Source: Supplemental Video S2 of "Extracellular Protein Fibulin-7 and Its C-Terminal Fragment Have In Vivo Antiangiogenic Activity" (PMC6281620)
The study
The authors study fibulin-7 (Fbln7), a secreted extracellular matrix protein, and its C-terminal fragment (Fbln7-C, amino acids 135-440). They test what these proteins do in a rat cornea model of new blood vessel growth and to human umbilical vein endothelial cells (HUVECs) in culture.

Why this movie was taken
It belongs to the single-cell migration assays. HUVECs are on a dish coated with recombinant Fbln7-C and stimulated with VEGF (a growth factor for endothelial cells); a companion movie shows cells on fibronectin, the control coating. The methods text instead describes adding Fbln7-C (100 µg/ml) to the medium; the movie caption says coated dish. It is one greyscale transmitted-light view that looks like phase contrast, with no labels. Nuclei were stained with SiR-DNA for tracking, but no separate colour channel is evident here. Time lapse over 24 h, 97 frames, so about 15 min per frame if evenly spaced. No clock or scale bar is visible.

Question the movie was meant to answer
How do individual endothelial cells behave on Fbln7-C over 24 h, in movement and in shape?

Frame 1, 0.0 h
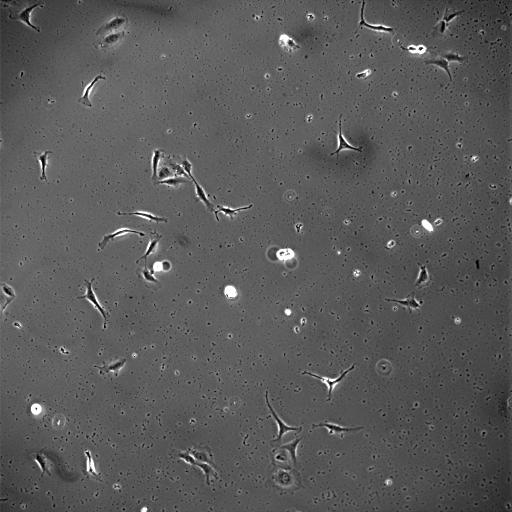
These are human umbilical vein endothelial cells, plated so sparsely that most must move without a monolayer to guide them. An endothelial cell normally crawls by gripping matrix through integrins, pushing out a Rac-driven, actin-rich front, and pulling up its rear with actomyosin. VEGF, acting mainly through VEGFR2, promotes this cycle, but the cycle also depends on the substrate for traction and adhesion signals. Here the substrate is Fbln7-C, so the experiment asks whether this fragment supports spreading and sustained travel under VEGF. In other HUVEC work, Fbln7-C binds β1 integrins and allows focal complexes but blocks their maturation into focal adhesions; Rac1 stays active while RhoA activity and contractility fall, giving a stellate shape [PMC7238533]. None of these molecules is visible here.

The cells have already attached and polarised, yet most are poorly spread: narrow spindles or three-armed bodies with thin processes and no obvious broad lamella. Adhesion at a few immature points, or too little contraction to draw the arms back into the body, could each give this shape, as could early spreading. Spindles and three-armed cells are also present on fibronectin at the same time, so thin shape alone is not specific to this coating. A few cells are flatter, including a pair near the upper left edge. Some cells touch in small groups. Rounded, phase-bright bodies could be unattached, dying or dividing cells. One frame cannot show which processes are leading fronts and which are trailing tails, or whether any cell is moving.

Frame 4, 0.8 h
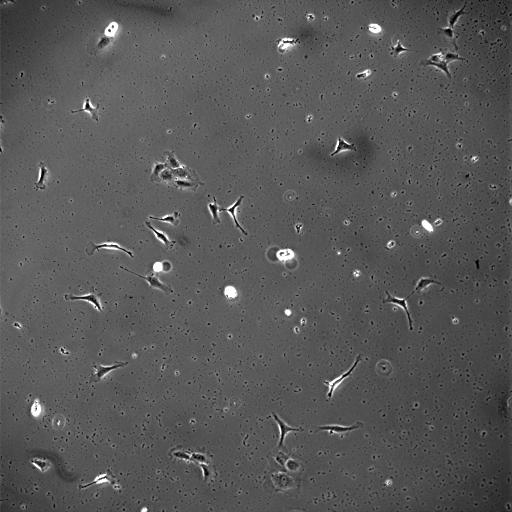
These cells are actively motile on Fbln7-C, but over 45 minutes many spend their activity remodelling arms as well as travelling. The arched cell below the central cluster shortens, then re-extends as a displaced arc, while the spindle near the upper left pulls in its long upper process and sprouts new arms at its lower end. The three-armed cell right of centre draws in its upper arm with little net movement. Such reversals probably reflect Rac-driven protrusions competing, and actomyosin reeling in those that fail to hold. Contacts are also labile: the spindle linked to the central cluster lets go, while the cluster's cells flatten together.

Some rounding is probably division: the bright doublet at upper right separates into two cells that re-spread, as daughters do after cytokinesis. A V-shaped neighbour and one of the flat upper-left pair then round up, perhaps entering mitosis, though detachment is possible. Several other bright bodies stay put and are probably dead or non-adherent. Without the fibronectin control, none of this can be credited to Fbln7-C.

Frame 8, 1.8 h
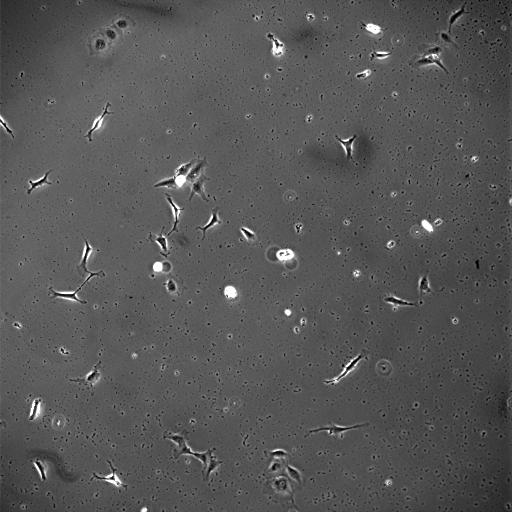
These cells on Fbln7-C keep changing direction by collapsing and rebuilding their polarity, which turns crawling into short, reoriented steps. The arched cell pulls in its long tail within about 15 minutes, then re-elongates nearly at right angles until its arm meets the cell below. The spindle beside the bright round body similarly shrinks to a compact form. Probably adhesions at a losing arm release and actomyosin contraction reels it in while Rac-driven protrusion restarts elsewhere.

Contacts reorganise too: the linked pair beneath the central cluster separates, and one partner abruptly shortens.

Rounding has more than one meaning here. The bright cell of the flat upper-left pair flattens by 1.0 h to leave three cells, supporting division. In the lower-centre group, the middle cell of three is phase-bright and round at 1.2 h and is replaced by two small linked bodies by 1.5 h, leaving four cells, which fits cytokinesis after only brief rounding. But the three-armed cell right of centre rounds by 1.0 h and re-spreads by 1.8 h as apparently one cell, suggesting reversible loss of adhesion, although overlapping daughters remain possible. A newly rounded body in the central cluster is still ambiguous.

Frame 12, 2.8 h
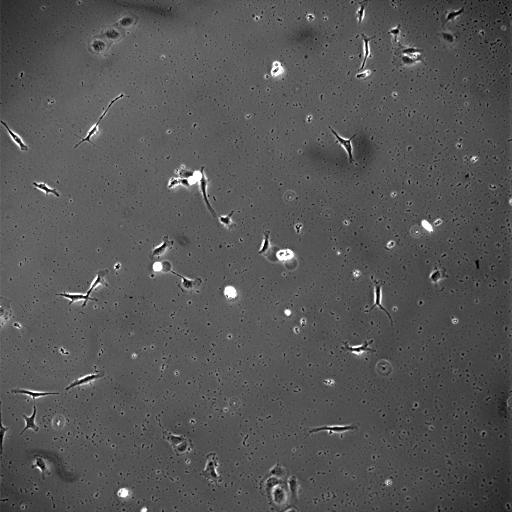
Contractile retraction on Fbln7-C now appears to outpace release of some adhesions, so cells tear as well as let go. One member of the linked pair at left stretches a long arm, then reels it in by 2.5 h, leaving a speck where the tip had been. The double-edged spindle at lower right likewise leaves a fragment at its old tail as it becomes forked by 2.2 h, then compact. This refines my earlier idea that losing arms simply detach: some tips probably hold firmly enough to break off.

Contacts also direct movement. A central-cluster cell stretches onto a neighbour and stays joined, while the spindle below reaches the cluster and shortens into it. The lower-centre chain instead breaks apart.

Two divisions show that these cells can complete cytokinesis on this coating. The bright upper-right cell elongates, becomes two bodies joined by a thin bridge, then separates into two spreading cells by 2.5 h. The lower-left cell, round since the start, elongates and by 2.2 h is two bodies on a thread that have almost parted by 2.8 h; they spread at once into a spindle and a star. New rounding, beside the cluster's bright body and at lower left, remains ambiguous between mitosis and detachment.

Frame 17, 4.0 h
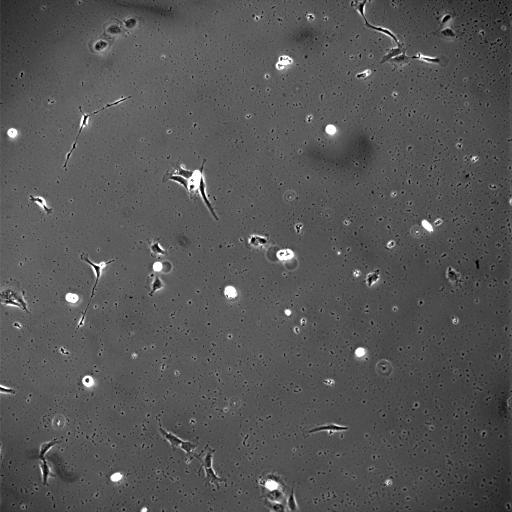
Rounding now becomes widespread: five polarised cells pull in their arms and turn phase-bright between about 3.5 and 4.0 h. One of the linked pair at left goes first, then the three-armed cell right of centre, which becomes a sphere within about 15 minutes. The forked lower-right cell and two left-side spindles follow. Mitotic rounding could explain some, but none has visibly produced daughters. Five so close together is many for a small unsynchronised population, so weakened adhesion under continuing contraction is a real alternative; re-spreading as one cell or two should separate these.

Other cells extend along contacts. The upper-right group lines up into a chain, and two lower-left cells join. Near the centre, a small cell leaves the cluster and meets another by 3.2 h, but they collapse into one compact body, so contact does not ensure stable alignment.

The long upper-left arm thins to a beaded strand and looks nearly severed, then appears joined again, suggesting a tether held by a persistent tip adhesion.

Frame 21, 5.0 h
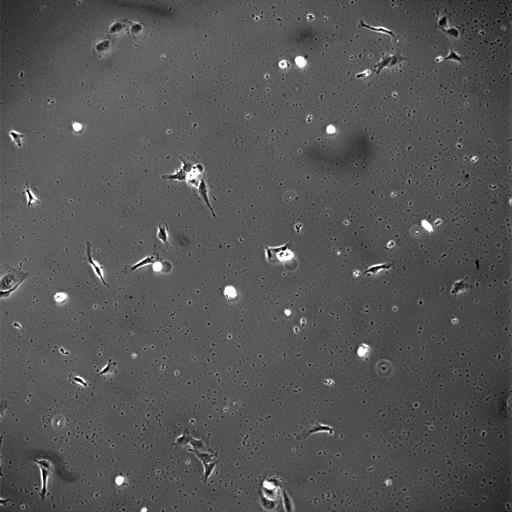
The rounding wave now resolves in different ways, so it cannot have a single cause. One left-side sphere, above the lower-left pair, re-spreads irregularly by 4.5 h, becomes two linked bodies at 4.8 h and then two separate small cells, supporting mitosis. The sphere nearest the left edge flattens as apparently one cell, more like reversible detachment. A third starts to spread by 4.2 h but is a sphere again at 4.8 h, so probably its new adhesions failed; others remain round.

The tethered upper-left cell first shortens one arm, then draws in everything and becomes a sphere between 4.2 and 4.5 h. Such speed suggests actomyosin contraction outrunning adhesion, though mitotic entry is possible. The branched cell below it reels in its long tail but stays polarised as a spindle.

The upper-right chain proves temporary: both outer cells let go by 4.8 h and the long one shortens. The two cells at lower centre instead draw closer, so contacts do not all fail.

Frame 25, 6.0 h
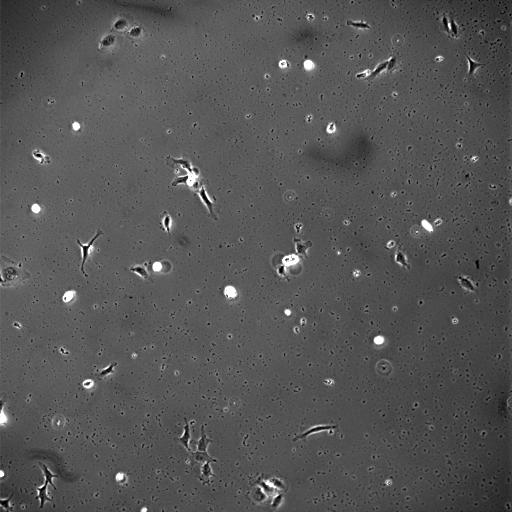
Repeated rounding now looks more like adhesion failing against contraction than like mitosis. One of the two small lower-left cells, probably a daughter of the division near 4.8 h, rounds by 5.2 h, partly flattens at 5.5 h and is round again at 5.8 h. Re-entry into mitosis so soon is implausible, though incomplete post-division spreading or early death remain possible; its presumed sister stays a short spindle. An elongated cell near the left edge also becomes a sphere between 5.5 and 5.8 h, cause still open. A lower-right sphere shifts position without visible arms, suggesting weak anchorage.

Collapse can still reset polarity: the long left spindle shrinks within about 15 minutes, regrows a lower arm by 5.5 h and has three long arms by 6.0 h. Retraction is faster than rebuilding, as expected if contraction follows adhesion release while protrusion needs new grip.

The lower-centre cells separate into narrow, still-touching bodies, while the arched cell simply lengthens, so instability is not uniform.

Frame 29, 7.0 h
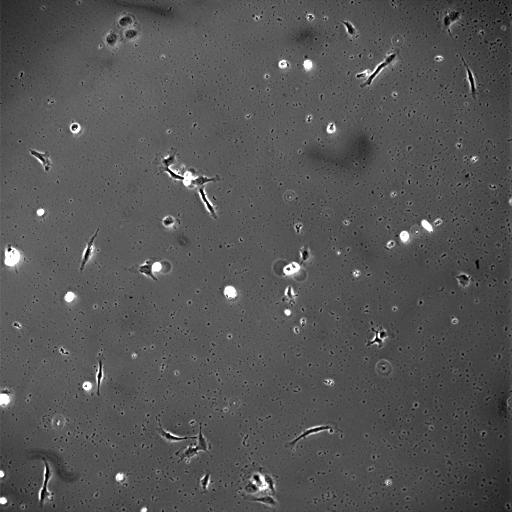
Adhesion on Fbln7-C keeps switching between grip and collapse, and some collapse is clearly reversible. The lowest cell of the central cluster shortens by 6.5 h, is compact and phase-bright at 6.8 h, then reappears as a long spindle along nearly its original line at 7.0 h. That is too fast for a typical mitosis and fits contractile recoil followed by re-extension, perhaps along surviving anchors. The presumed daughter at lower left likewise compacts at 6.5 h and re-extends at a new angle.

Being well spread gives no protection: the broad left-edge cell and the spindle right of centre, just after reaching its greatest length, each become spheres between 6.8 and 7.0 h. Sudden adhesion loss under tension is likely, though mitotic entry remains possible. The lower-right sphere re-spreads as a small branched body, so it was viable; whether it divided is unclear.

Other cells stabilise simpler polarity: the three-armed left cell loses one arm and stays a spindle. Contacts still turn over, with the lowest lower-centre cell breaking away.

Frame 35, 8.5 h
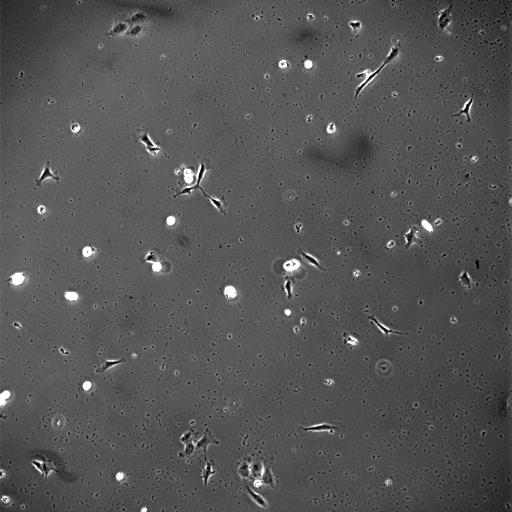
Polarity on Fbln7-C stays provisional: cells rebuild arms repeatedly, but an extended axis rarely lasts. The lower-left spindle draws in by 7.5 h, sprouts three arms by 8.0 h, then points along two different axes by 8.5 h. The cell beside the bright body stretches away by 7.8 h, then recoils to it, probably because its outer adhesions gave way while an anchor near the body held. A nearby compact cell elongates briefly at 7.5 h and is a sphere by 7.8 h; the long left spindle also rounds and stays round.

Rounding again has two outcomes. The lower-right branched body separates into two spreading cells by 7.8 h, so its earlier rounding was probably at least partly mitotic, not simply weak anchorage as I suggested. The sphere right of centre instead re-spreads by 8.2 h as apparently one cell, favouring reversible detachment.

The central cluster sheds its upper-left portion, while other members meet at thin arm tips. The upper-right spindle keeps lengthening, so some cells sustain polarity.

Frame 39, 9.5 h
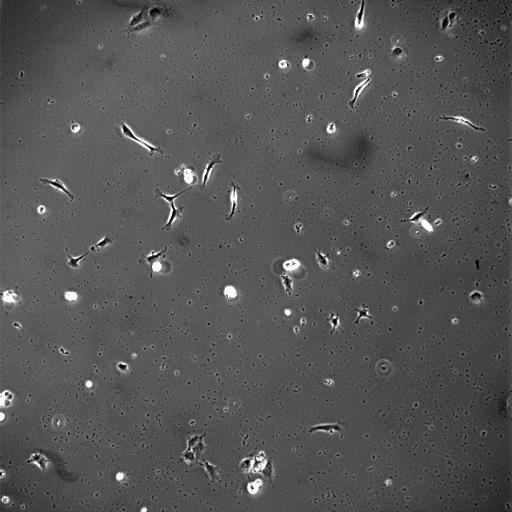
Rounding on Fbln7-C leads to division, recovery or probably death. The left-side sphere elongates by 9.0 h, becomes two bodies at 9.2 h and then two spreading cells joined by a thin bridge, strongly supporting cytokinesis. The sphere below the central cluster instead spreads by 8.8 h as apparently one cell, then links to a cluster member, showing regained adhesion. The left-edge sphere turns into a persistent, blistered mass, suggesting apoptotic blebbing, though vigorous non-apoptotic blebbing is possible.

Contacts keep turning over: the cluster's three-way junction gives way by 9.2 h, and two members become separate spindles. The three-armed left cell compacts, then re-extends and turns its axis, again resetting polarity. The lower-left spindle shortens into a compact body.

The upper-right spindle does not show sustained polarity as I suggested: by 9.0 h it resolves into two bodies, probably two cells that had been aligned end to end, though tearing of one is possible.

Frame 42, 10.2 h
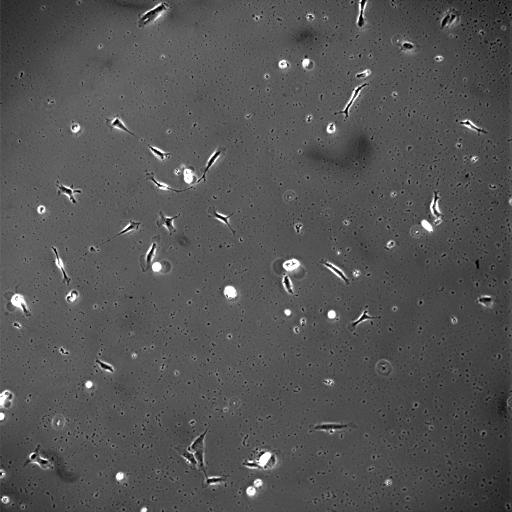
Adhesion on Fbln7-C is recovering in several cells even as others collapse. The left-side daughters crawl apart, the lower becoming a spindle while the upper trails a thin strand. A small body stays between them, probably a midbody or bridge remnant, which strengthens the case for cytokinesis.

The long upper-left spindle also resolves into two cells that pull their link thin until it parts by 10.2 h. No rounding precedes this here, so they may be aligned neighbours, though late post-mitotic separation is possible.

Below the bright body, the lower cluster cell rounds on a tether by 10.0 h, then is free and star-shaped by 10.2 h. Recovery as one cell within 15 minutes fits contractile recoil, not mitosis. Its former partner keeps a long arm linked to the spindle beside the body. At lower right, a probable daughter from 7.8 h becomes a sphere, too soon for another mitosis.

The blistered left-edge mass extends a flatter process, which weakens my apoptosis reading unless a separate cell lies beneath it.

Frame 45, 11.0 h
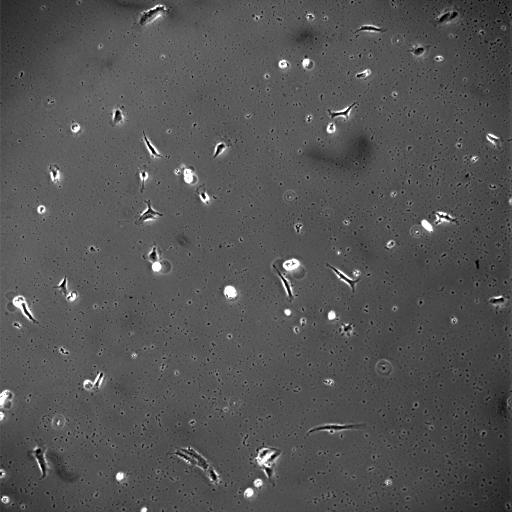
Most cells on Fbln7-C keep cycling through recoil and regrowth, probably because actomyosin tension repeatedly breaks a few weak anchors. The long arm joining the spindle beside the bright body to its former partner is gone by 10.5 h, and both cells end shorter. The multi-armed left cell compacts, is a sphere at 10.8 h and has re-extended as apparently one cell by 11.0 h, too quickly for typical mitosis. The upper-right spindle recoils within 15 minutes, then regrows as a three-armed cell along a new axis.

Contact can end in crowding: the star-shaped cell below the bright body meets its left neighbour, and by 11.0 h they share one three-armed outline. They are probably overlapping, since fusion would be unusual.

Some cells hold. The lower-centre group aligns in parallel, and the long horizontal spindle lengthens. The left-edge process becomes a spindle-like body beside the bright blister, making a separate cell beneath it more likely and leaving the blister's fate open.

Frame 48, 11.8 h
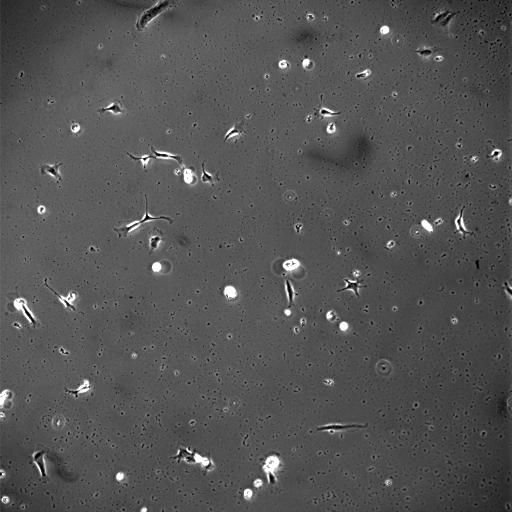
Neither alignment with neighbours nor an extended shape protects these cells from contractile collapse on Fbln7-C. The lower-centre group, which I said was holding, lengthens at 11.2 h, but a phase-bright body appears within it at 11.5 h and the whole group has shortened by 11.8 h. Adhesion loss under tension is likely, though one cell may be entering mitosis. The upper-right spindle stays extended until 11.5 h, then becomes a sphere within 15 minutes, its cause still open.

Other cells use retraction to turn. The spindle right of centre shortens into a star by 11.5 h, while the cell near the right edge compacts and regrows almost perpendicular to its old axis.

Grip is still possible. Two cells left of the bright body join end to end, and the shared three-armed outline below them lengthens and resolves into what look like two bodies, favouring overlap over fusion. The long horizontal spindle keeps its axis while drawing in one end, so polarity can persist.

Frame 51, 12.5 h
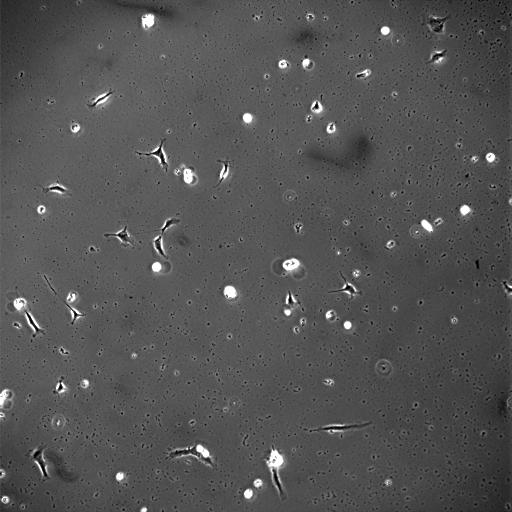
A second wave of collapse runs through these cells on Fbln7-C, again across very different shapes. At the upper-left edge, the broad body made by the three flat cells piling onto one another contracts together into one phase-bright mass between 12.0 and 12.2 h, so close contact does not anchor it. The cell near the right edge becomes a sphere by 12.5 h, as do the cell above and right of the bright body and a small right-side cell. Contraction overcoming weak adhesion is likely, though mitotic entry remains possible for the single cells because none has yet divided or re-spread.

The shared three-armed outline proves to be at least two cells, supporting overlap over fusion: one pulls away on a thread that thins and almost vanishes, while the compact cell below extends to meet the other. The end-to-end pair instead shortens into one three-armed outline, probably overlapping again.

The long left spindle moves its body away from its old arm, which thins as if its tip still holds. The lower-centre group re-extends, so its collapse was partly reversible, and the horizontal spindle lengthens along its axis.

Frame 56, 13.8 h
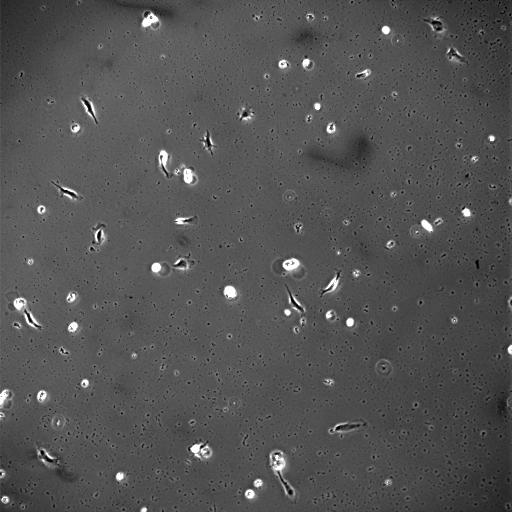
Retraction on Fbln7-C can cut a cell in two, because some tip anchors hold while the rest of the cell moves off. The thread joining the long left spindle to its old arm disappears. The stranded arm edges further away along its old axis for about an hour, then shrinks to a speck by 13.8 h, so the fragment probably kept some contractile or motile machinery. The parent cell re-extends by 13.5 h, yet becomes a sphere 15 minutes later.

The lower-left cell likewise goes from long spindle to sphere between 13.0 and 13.2 h. The lower-centre group compacts again, so its recovery was temporary, and even the long horizontal spindle shortens by 13.8 h. Recoil under weak adhesion fits, although some rounding could be mitotic.

The sphere above and right of the bright body re-spreads as one spiky cell, favouring reversible detachment. The collapsed upper-left mass becomes lobed by 13.5 h. Since three cells had gone into it, separate rounded cells explain the lobes more simply than division does, though blebbing may add to them. The pair below the bright body separates and recoils after a long arm stretches between them.

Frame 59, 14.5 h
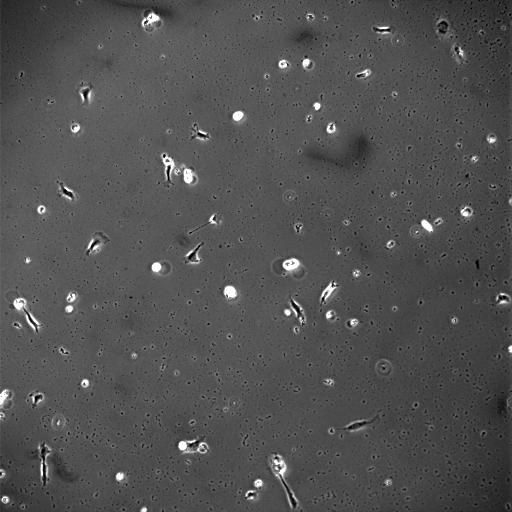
Cells on Fbln7-C can still build a broad front but have trouble keeping it in one place. The left-side cell flattens toward its lower end at 14.0 h, becomes a star at 14.2 h, then carries a fan-like lamella on the opposite side with a narrow tail by 14.5 h. This is a polarity reversal, probably Rac-driven protrusion switching sides, and it shows that the machinery for a lamella is intact.

The spiky cell above and right of the bright body stretches until 14.2 h, then rounds within 15 minutes, its second rounding in about two hours. Recurrent adhesion loss fits best, although this later rounding could be mitotic. An upper-right sphere instead becomes a short spindle as apparently one cell, so recovery continues.

Below the bright body, both separated cells compact; then the upper one moves off trailing a thin, probably anchored tail, while its neighbour regrows an arm. The long horizontal spindle re-extends, so its shortening was temporary.

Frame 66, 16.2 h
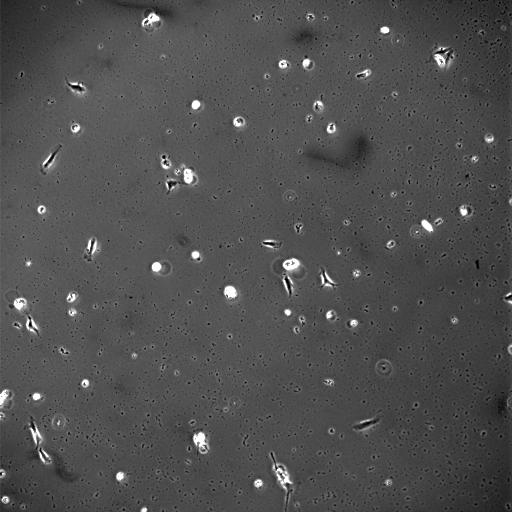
Retraction on Fbln7-C is not always a dead end: in at least one cell, releasing the tail leads to sustained travel. The upper cell below the bright body pulls in its tail by 14.8 h, then moves several cell widths toward the lower right, continuing through a rounded phase at 15.5 h and ending as a spindle. Front-rear polarity probably survived the loss of shape. Its former neighbour stretches long arms at 15.0 h, then becomes a sphere by 15.2 h and stays put.

One spindle right of centre snaps back by 15.0 h and re-extends in the opposite direction, toward the bright doublet, with no fragment visibly torn from it: here the losing end released cleanly and the cell reversed. The left cell's fan does not last.

At the lower left, near the edge, two cells pull apart until only a thin thread joins them at 15.0 h. Two overlapping bodies were already present here and neither rounded first, so neighbours separating fits better than cytokinesis. They later touch end to end. The other lower-left cell, which rounded at 13.2 h and flattened briefly at 14.5 h, is a sphere again by 14.8 h and stays round. The lower-centre group stays rounded from 15.5 h, while two upper-right cells converge.

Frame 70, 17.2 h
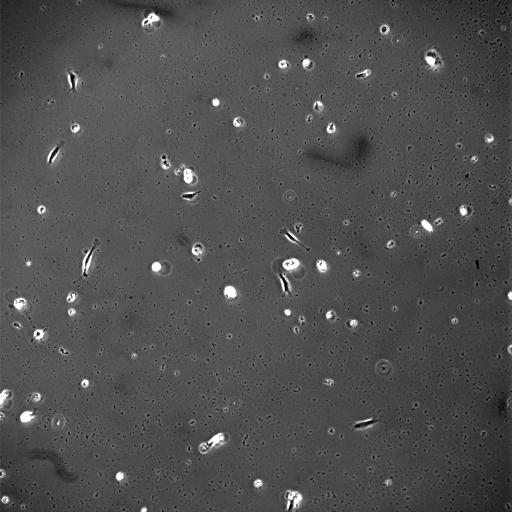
Some rounded cells on Fbln7-C now look lost rather than merely detached. Three spheres (left of centre, above the lower-left pair and toward the upper right) change from bright to dull and granular between about 16.5 and 17.0 h without spreading. Bright neighbours are unchanged, so focus is unlikely; membrane failure during cell death fits, though early flattening could dim them too.

Contact offers little stability. The lower-left pair parts at 16.5 h, then its upper cell becomes a sphere; the other stretches up to it and is drawn in, leaving one compact mass by 17.2 h. The upper-right pair also compacts. Right of centre, the three-armed cell loses its arms stepwise before rounding, suggesting serial adhesion failure.

Living cells still repolarise. The left spindle tries three arms for at least 15 minutes, then keeps one axis, as expected if competing protrusions are resolved by tension. The triangular cell below the bright body stretches beneath it and moves past, while the rounded lower-centre group re-extends.

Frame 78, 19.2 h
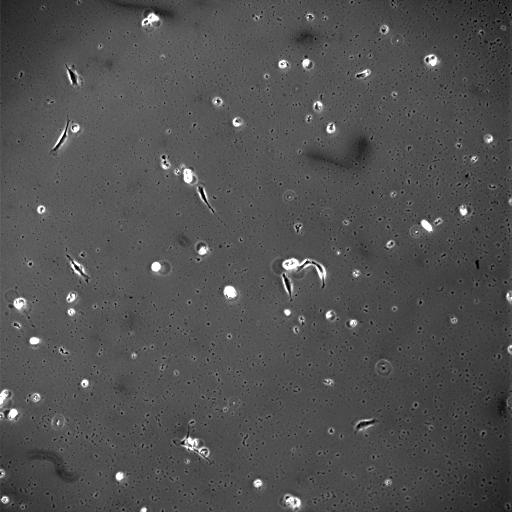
Even this late, some HUVECs on Fbln7-C regain grip after rounding. The sphere beside the bright central doublet stays round until about 18.2 h, then spreads into a spindle by 18.5 h as apparently one cell, favouring reversible detachment over division. The spindle above it extends and meets it by 19.0 h, and together they form an arch reaching the doublet. This is probably two joined cells bent by tension between a few anchors.

Others still fail. A spiky cell that had pulled away from the left-edge blister keeps short arms until 18.0 h but is a smooth sphere by 18.2 h and stays round. Below it, the compact mass left by the lower-left pair swings out an arm at 17.8–18.0 h, withdraws it and shifts toward the edge, still compact. The sphere left of and above centre turns dull without spreading, again suggesting death.

The left spindle did not settle on one axis as I suggested: it shortens, re-elongates, collapses to a star, then turns by 19.2 h. The cell below the upper bright body, however, holds one axis from 18.0 h, so polarity can last over an hour.

